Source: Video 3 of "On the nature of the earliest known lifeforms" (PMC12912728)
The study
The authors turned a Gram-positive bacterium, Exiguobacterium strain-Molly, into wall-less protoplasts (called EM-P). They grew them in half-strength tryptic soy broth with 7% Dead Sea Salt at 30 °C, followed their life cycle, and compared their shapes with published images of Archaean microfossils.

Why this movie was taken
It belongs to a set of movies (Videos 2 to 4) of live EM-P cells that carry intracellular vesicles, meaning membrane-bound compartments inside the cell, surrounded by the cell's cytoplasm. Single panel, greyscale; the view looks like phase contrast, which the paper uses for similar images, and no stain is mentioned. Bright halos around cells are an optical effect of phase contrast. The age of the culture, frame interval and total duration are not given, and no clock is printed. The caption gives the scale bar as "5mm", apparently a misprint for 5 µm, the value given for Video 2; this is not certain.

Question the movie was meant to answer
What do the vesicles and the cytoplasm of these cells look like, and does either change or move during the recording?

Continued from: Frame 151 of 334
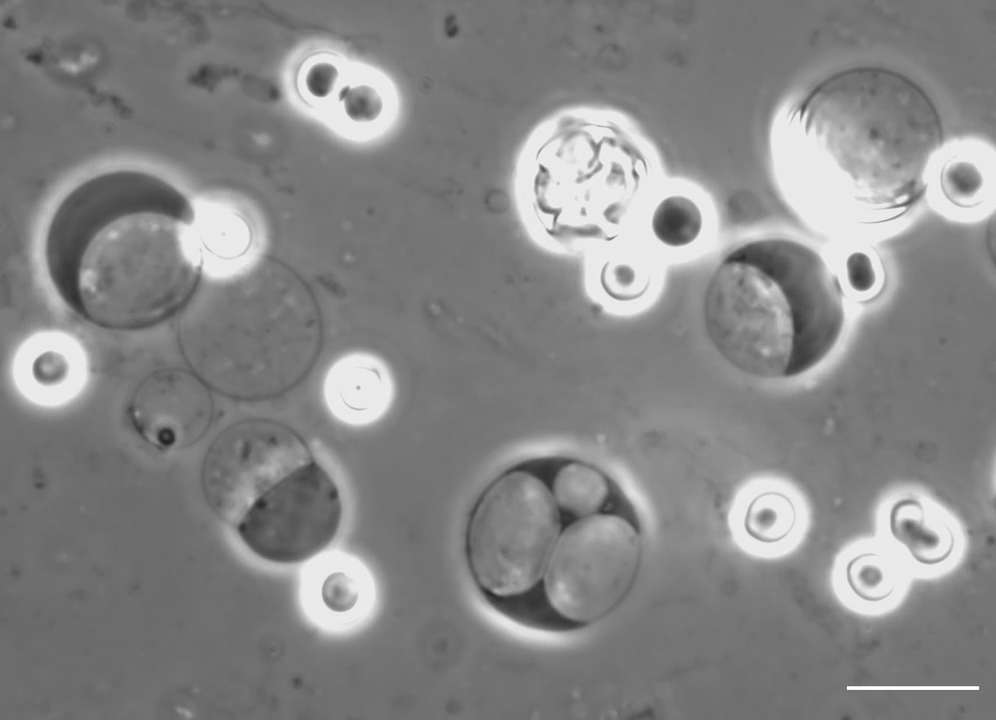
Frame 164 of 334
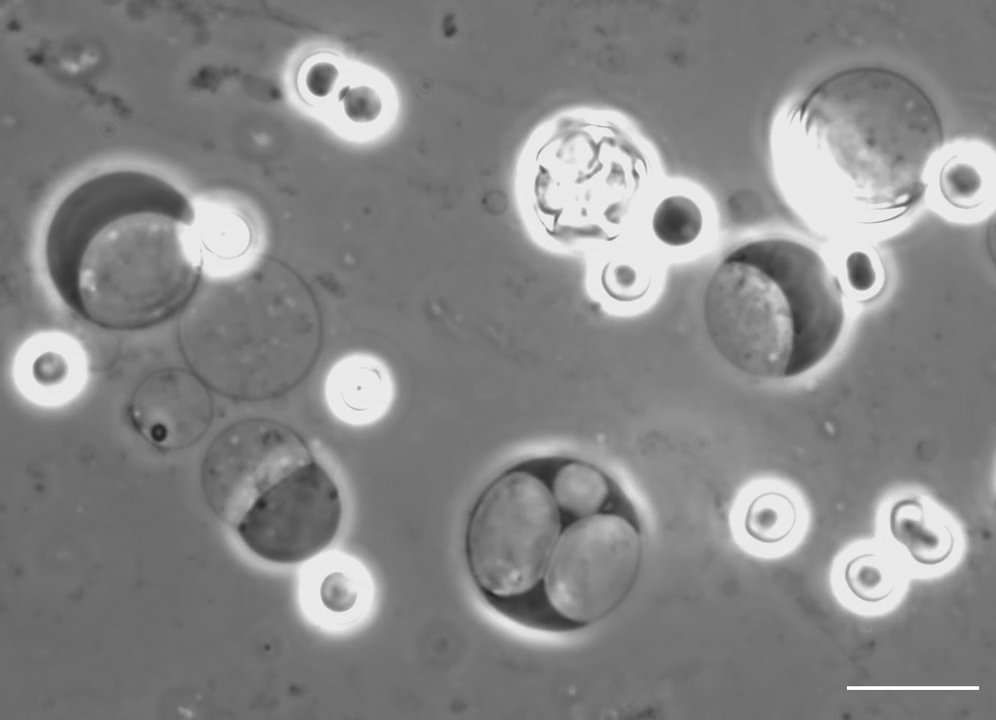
The vesicle in the half-filled cell keeps mixing its granules, and the elongated dark body noted earlier does not last. It first gives way to a short row of separate grains, then to a blurred patch, which favours several grains meeting or overlapping in depth over one rigid particle. Dark material also appears in the bright zone along the cytoplasm, so granules evidently reach that boundary, while the spots in the cytoplasm again hold their places.

In the smaller pale sphere, the dark granule moves slightly inward and then sideways around the rim, reversing its last approach to the membrane. This weakens the case for firm attachment; hindered diffusion or a loose tether still fits.

A very faint, thin curved rim attached to the dense haloed cell beside this sphere stands out again as loose dark material shifts across it. The same rim was there early in the recording, so it is a lasting structure, probably an emptied vesicle or a membrane fragment, and not a new bud. The established vesicles keep their shape and size.

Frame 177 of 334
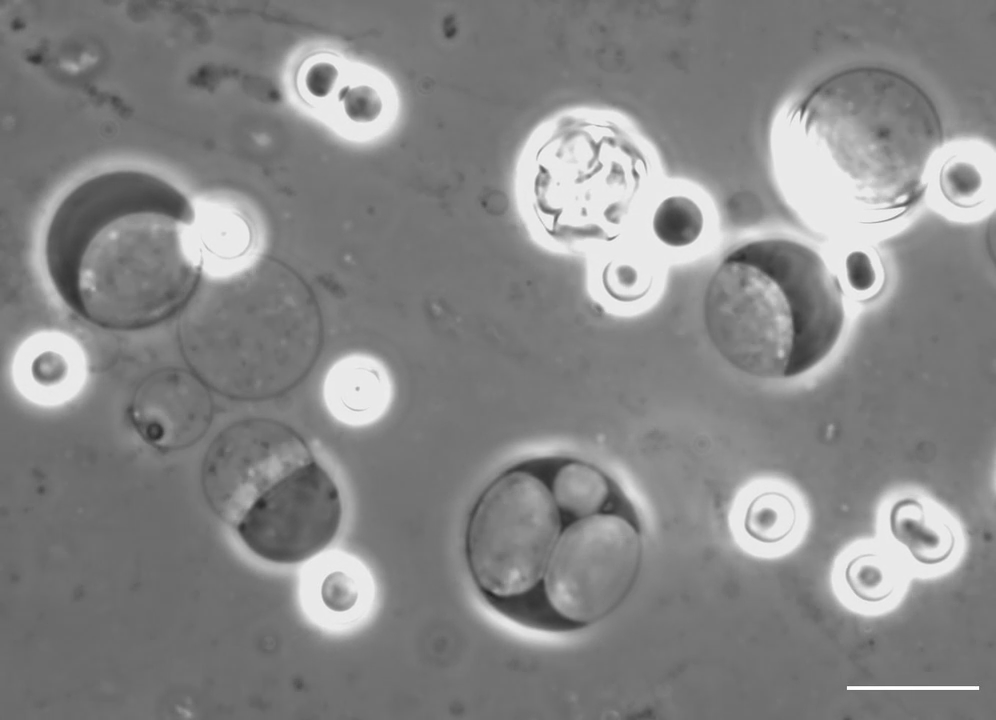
The half-filled cell's vesicle is dispersing the granules that had gathered in it, which fits separate particles diffusing in thin fluid. The blurred dark patch on the side away from the cytoplasm breaks up, and by the end small dark grains lie scattered through the vesicle. This is further evidence against lasting adhesion between them. The dark spots in that cell's cytoplasm again keep their places, so the contrast between mobile and restrained compartments persists.

In the smaller pale sphere, the dark granule creeps a little farther the same way along the rim and loses its sharp ring as it changes depth. It has visited this stretch of rim before, so wandering within one small region still suits hindered diffusion or a loose tether, not directed movement.

The faint rim beside the neighbouring haloed cell becomes harder to see while loose dark material lies across it, so its fading is no evidence that a vesicle has formed or been lost. The established vesicles and cytoplasmic boundaries are unchanged.

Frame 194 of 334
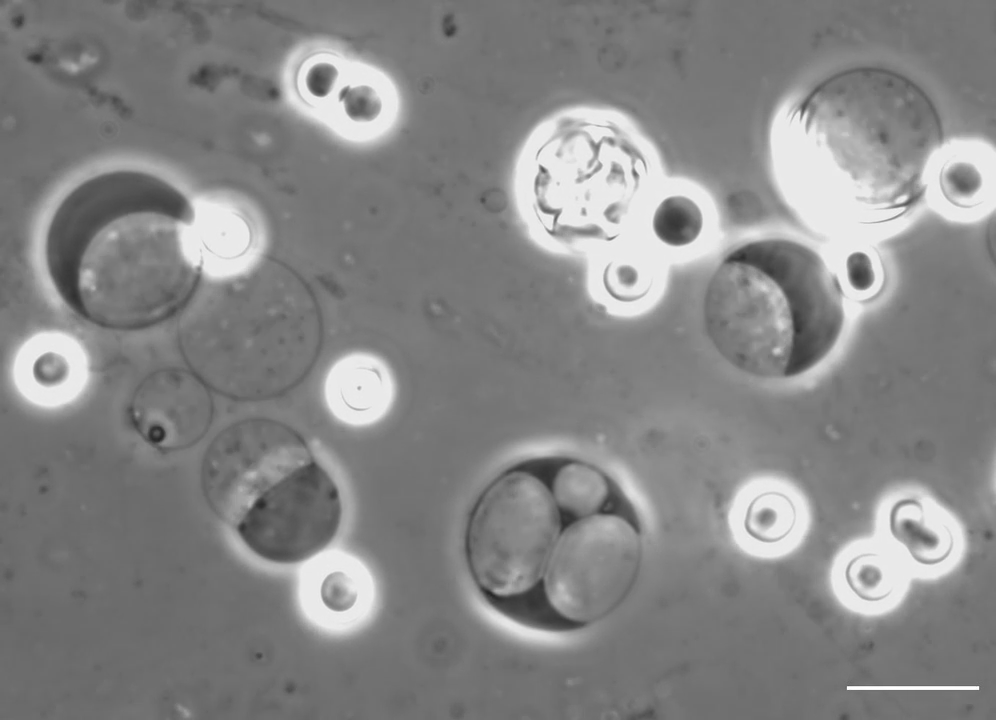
The half-filled cell's vesicle keeps stirring its contents right up against the cytoplasm, yet the membrane between the two compartments holds its line. The bright zone along this boundary begins as separate patches and becomes a more continuous, finely mottled band, while dark grains elsewhere in the vesicle rearrange. The zone is therefore probably a fixed phase halo whose texture changes as granules pass through it, rather than a layer of material bound to the membrane. The dark spots in the cytoplasm still keep their places.

In the smaller pale sphere, the dark granule sharpens into a ring with a bright centre and moves only slightly, so most of its motion is again probably in depth. In the large cell beyond the crescent beside the dense rod, a compact dark body remains in one neighbourhood for most of the interval while smaller grains rearrange around it, and it is fainter by the end. Slower wandering fits a larger particle or several grains held together. No vesicle visibly fuses, opens or changes size.

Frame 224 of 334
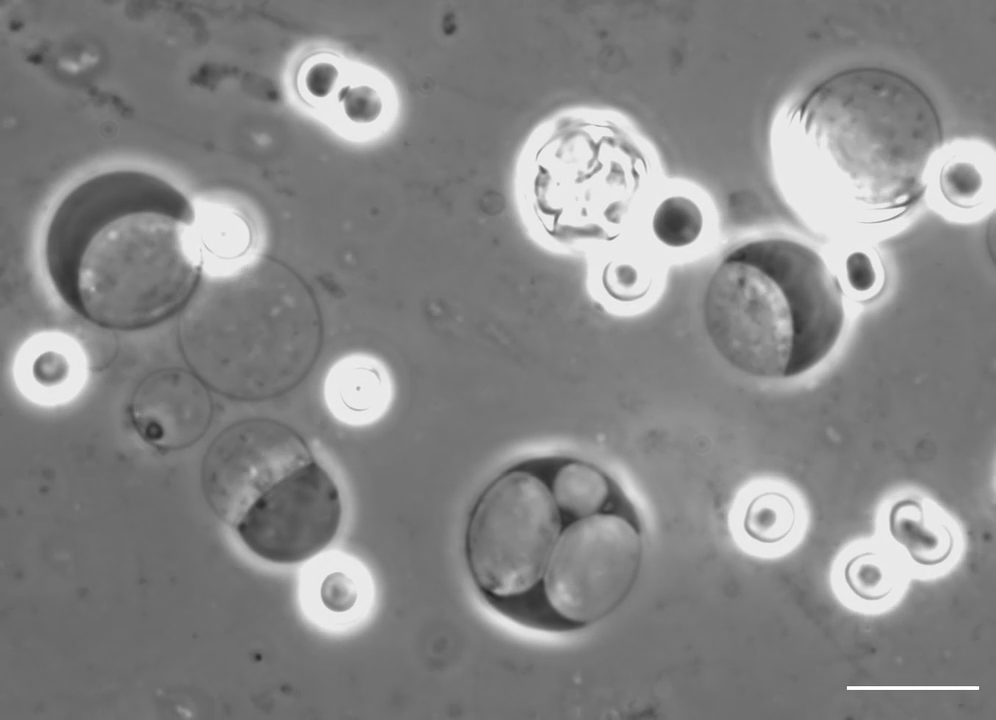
The half-filled cell's vesicle keeps its granules mobile up to the cytoplasmic boundary, while the membrane there stays in place. The bright zone, nearly continuous before, is broken into patches again, although its average brightness hardly changes. This fits a steady halo that sets the overall level and passing granules that redraw the texture.

In the crescent-shaped cell beside the dense rod, a bright granule stays near the crescent's lower end for much of the interval, then fades, while dark grains elsewhere rearrange. Motion through focus near the membrane still explains this. The smaller pale sphere's granule shifts only slightly and its sharp ring blurs, as expected from bobbing in depth.

The faint rim beside the neighbouring haloed cell is clear again in the same place, now that less loose material lies over it. It is probably a thin-walled, emptied vesicle or membrane fragment attached to that cell, not a new bud. The packed ovals and the cytoplasm keep their shapes.

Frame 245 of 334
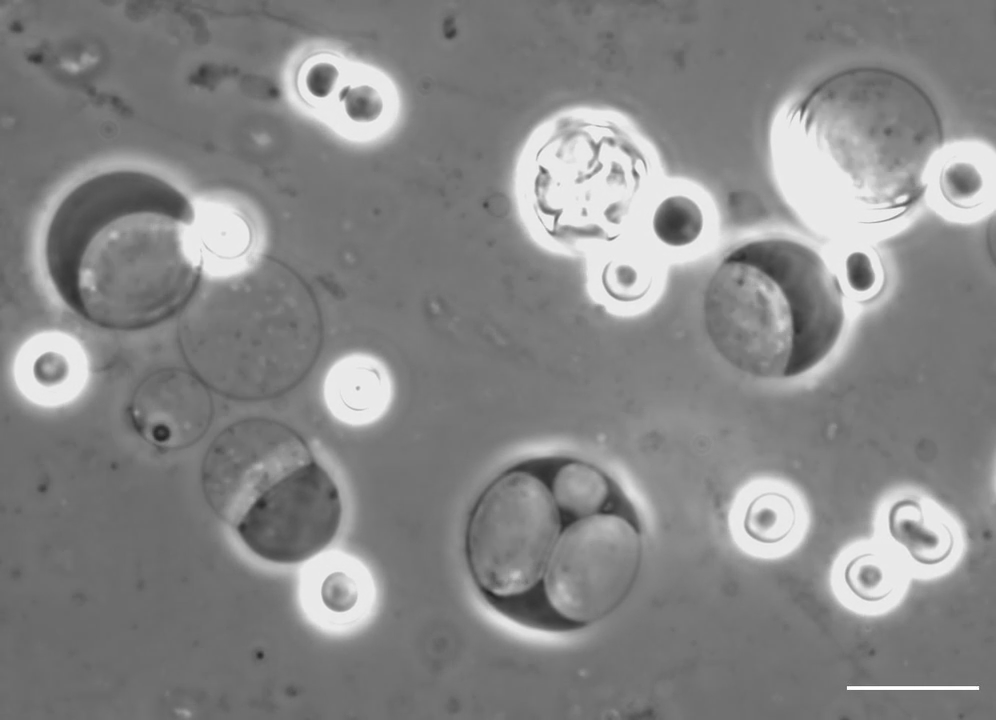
The granule in the smaller pale sphere is diffusing along the membrane rather than being pinned to it. After hovering for most of the interval it slides along the rim by roughly its own radius, away from a speck that stays in place on the rim, and sharpens into a dark ring with a bright centre. Most of this shift happens at the very end, as a random step would. A fixed, rigid anchor at one point now looks less likely; hindered diffusion beside the membrane, or a loose attachment, still fits.

In the large pale sphere, a few bright granules line up near the stationary bright pair on the side away from the crescent-shaped cell and then disperse into scattered dark and bright ones. The pair itself remains, so free particles are mixing in thin fluid beside material that is held. The neighbouring crescent's bright clump also keeps its place at the cytoplasmic boundary throughout.

The bright zone in the half-filled cell is a more continuous band again, so its patchiness is reversible, probably because granules pass through it. The vesicles and cytoplasm keep their shapes, and none visibly fuses or opens.

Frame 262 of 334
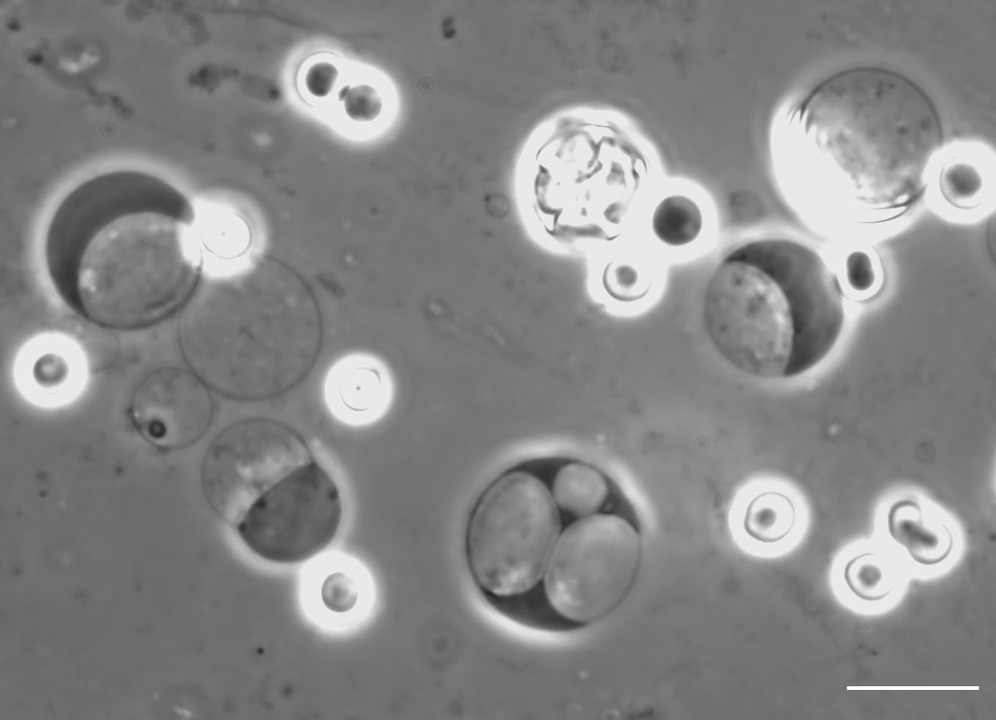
The granule in the smaller pale sphere is again wandering beside the membrane rather than travelling around it. It creeps by less than its own radius toward the speck fixed on the rim, and its contrast softens slightly, so it has probably also changed depth. The steps are small, and earlier runs in one direction reversed, so hindered diffusion or a loose attachment still explains this best.

In the half-filled cell, the smooth bright band beside the cytoplasm turns ragged and spreads a little farther into the vesicle, while the boundary and the dark cytoplasmic spots stay put. Its average brightness is nearly steady, so granules moving through the phase halo are enough to account for the new outline.

The large pale sphere keeps a similar number of distinct granules within an unbroken rim; the bright pair near the far side holds its place while the rest rearrange. The neighbouring crescent's clump likewise remains at its boundary while the fainter vesicle texture shifts. No vesicle visibly fuses, opens or changes size.

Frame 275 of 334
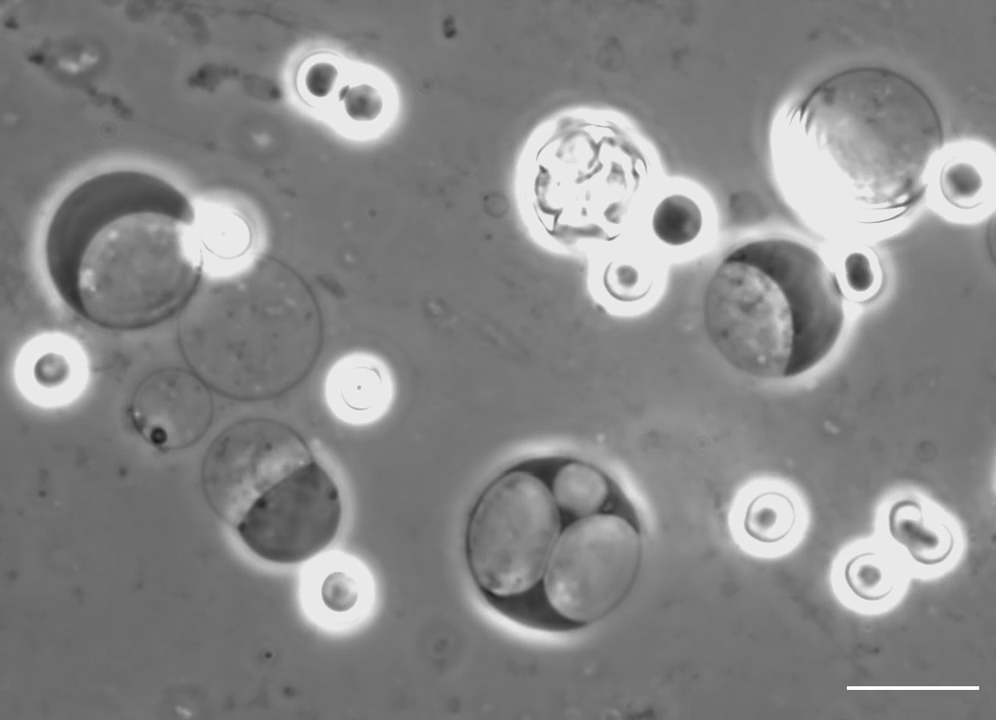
The granule in the smaller pale sphere has turned back toward the membrane, moving outward in small steps that add up to nearly its own radius while its pale centre shrinks. It evidently changes depth as well, and the rim shows no outward bulge where it approaches. A loose speck in the medium below the half-filled cell shifts by a similar distance and blurs, so thermal motion is enough to explain the granule's step; hindered diffusion beside the membrane remains the simplest reading.

In the large pale sphere, a few extra bright granules appear and then give way to scattered dark ones, while the bright pair near the far rim stays where it was. The changing ones fit particles reversing contrast as they pass through focus; the steady pair is probably attached material.

The half-filled cell's bright zone draws back into a mottled band along the cytoplasm, so its recent spread was reversible. The dark cytoplasmic spots and the neighbouring crescent's clump keep their places, and no vesicle visibly fuses, opens or changes size.

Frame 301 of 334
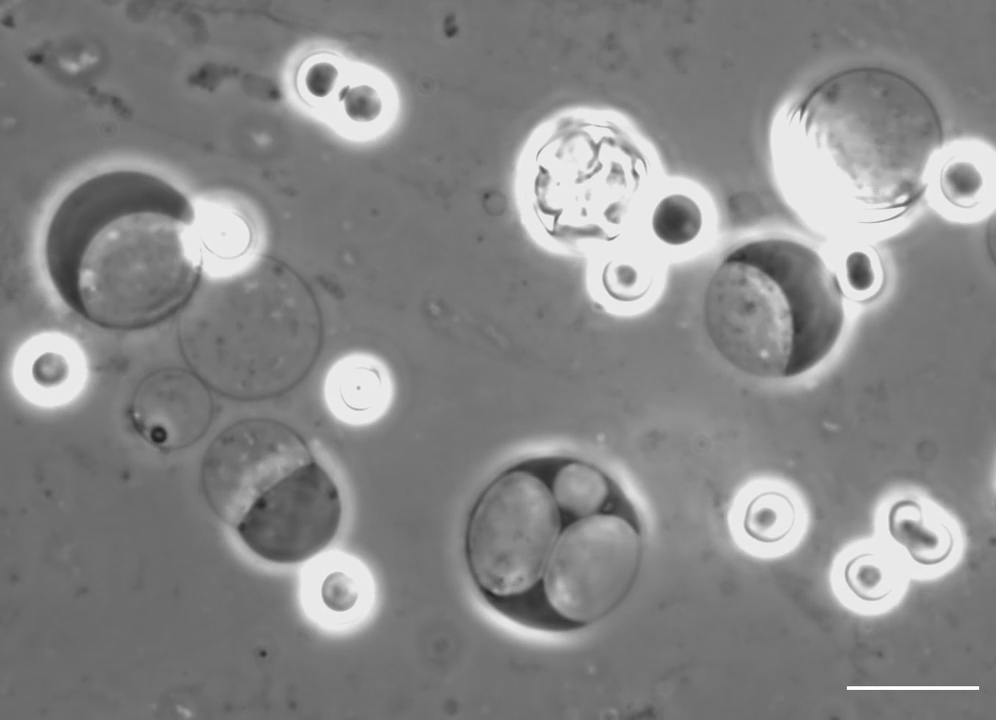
The vesicles keep their contents mixing by what is probably thermal motion, and the cells' architecture has not changed. The granule in the smaller pale sphere ends almost where it began, its pale centre widening as its focus changes, while the loose speck below the half-filled cell shifts farther. The granule is about 0.6 µm across and the speck about 0.2 µm, if the scale bar is 5 µm, so size alone would make the granule slower; the comparison does not by itself show that the membrane holds it back.

In the half-filled cell, dark grains scatter and regroup through the vesicle and the bright zone varies between smooth and mottled, but the spots in the cytoplasm hold their places. The large pale sphere's distinct grains fluctuate in number without a trend and its rim stays intact, as expected from motion through focus.

In the crescent-shaped cell beside the dense rod, a bright granule stands out again near the crescent's lower end. Its repeated return suggests a granule lingering near the membrane, though successive visitors remain possible. No vesicle visibly fuses, opens or changes size.

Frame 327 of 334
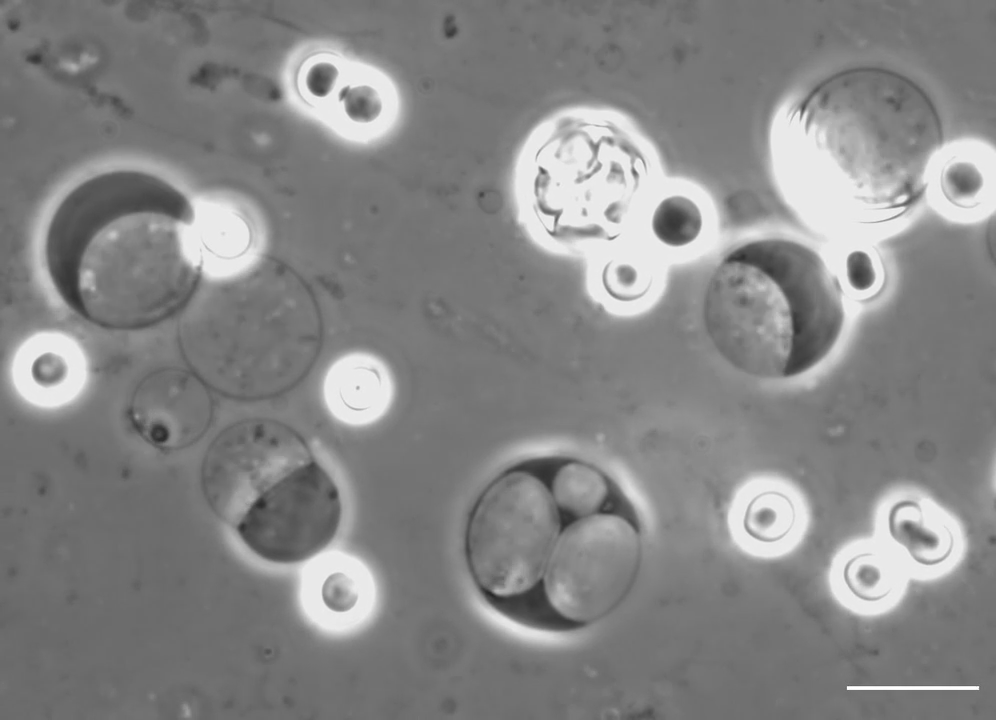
The vesicles end the recording much as they began it, with granules mixing inside closed membranes and cytoplasm that does not visibly flow. In the crescent-shaped cell beside the dense rod, the bright granule near the crescent's lower end fades, several bright specks appear along the cytoplasmic boundary, and dark grains regroup farther inside, yet the boundary keeps its curve. In the half-filled cell, a few dark grains collect on the side away from the cytoplasm; similar groups dispersed earlier, so this one need not mean adhesion.

The granule in the smaller pale sphere loses its sharp ring with almost no sideways movement, and the loose speck in the medium blurs too, so movement in depth accounts for both.

Over this recording, then, particle motion inside the vesicles has not visibly remodelled the cells. Thermal motion explains it most simply, but the granules' identity and how the vesicles formed remain unresolved.

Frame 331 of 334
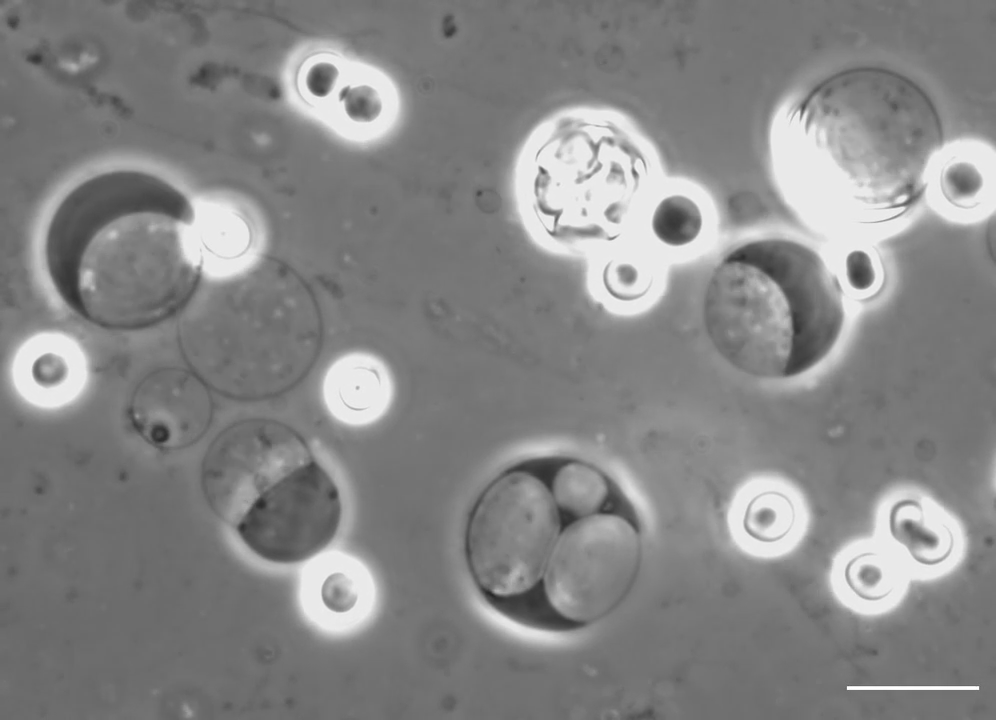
The granules keep mixing inside closed vesicles, and a single step of the recording, from one distinct image to the next, is enough to rearrange them while the membranes hold still. In the half-filled cell, the dark grains that had collected on the side away from the cytoplasm are already fainter and less compact, so that group is dispersing or leaving focus, and lasting adhesion again looks unlikely. In the crescent-shaped cell beside the dense rod, dark grains and bright specks form a new pattern, including along the cytoplasmic boundary, yet a dark spot on the cytoplasmic side of that boundary stays put, as expected if the cytoplasm is crowded or the spot is membrane-bound.

In the large pale sphere, small grains take new positions around the bright pair that has kept its place near the far rim. The smaller sphere's granule hardly moves. No vesicle visibly fuses, opens or changes size, so the earlier reading of probable thermal motion within stable compartments stands.

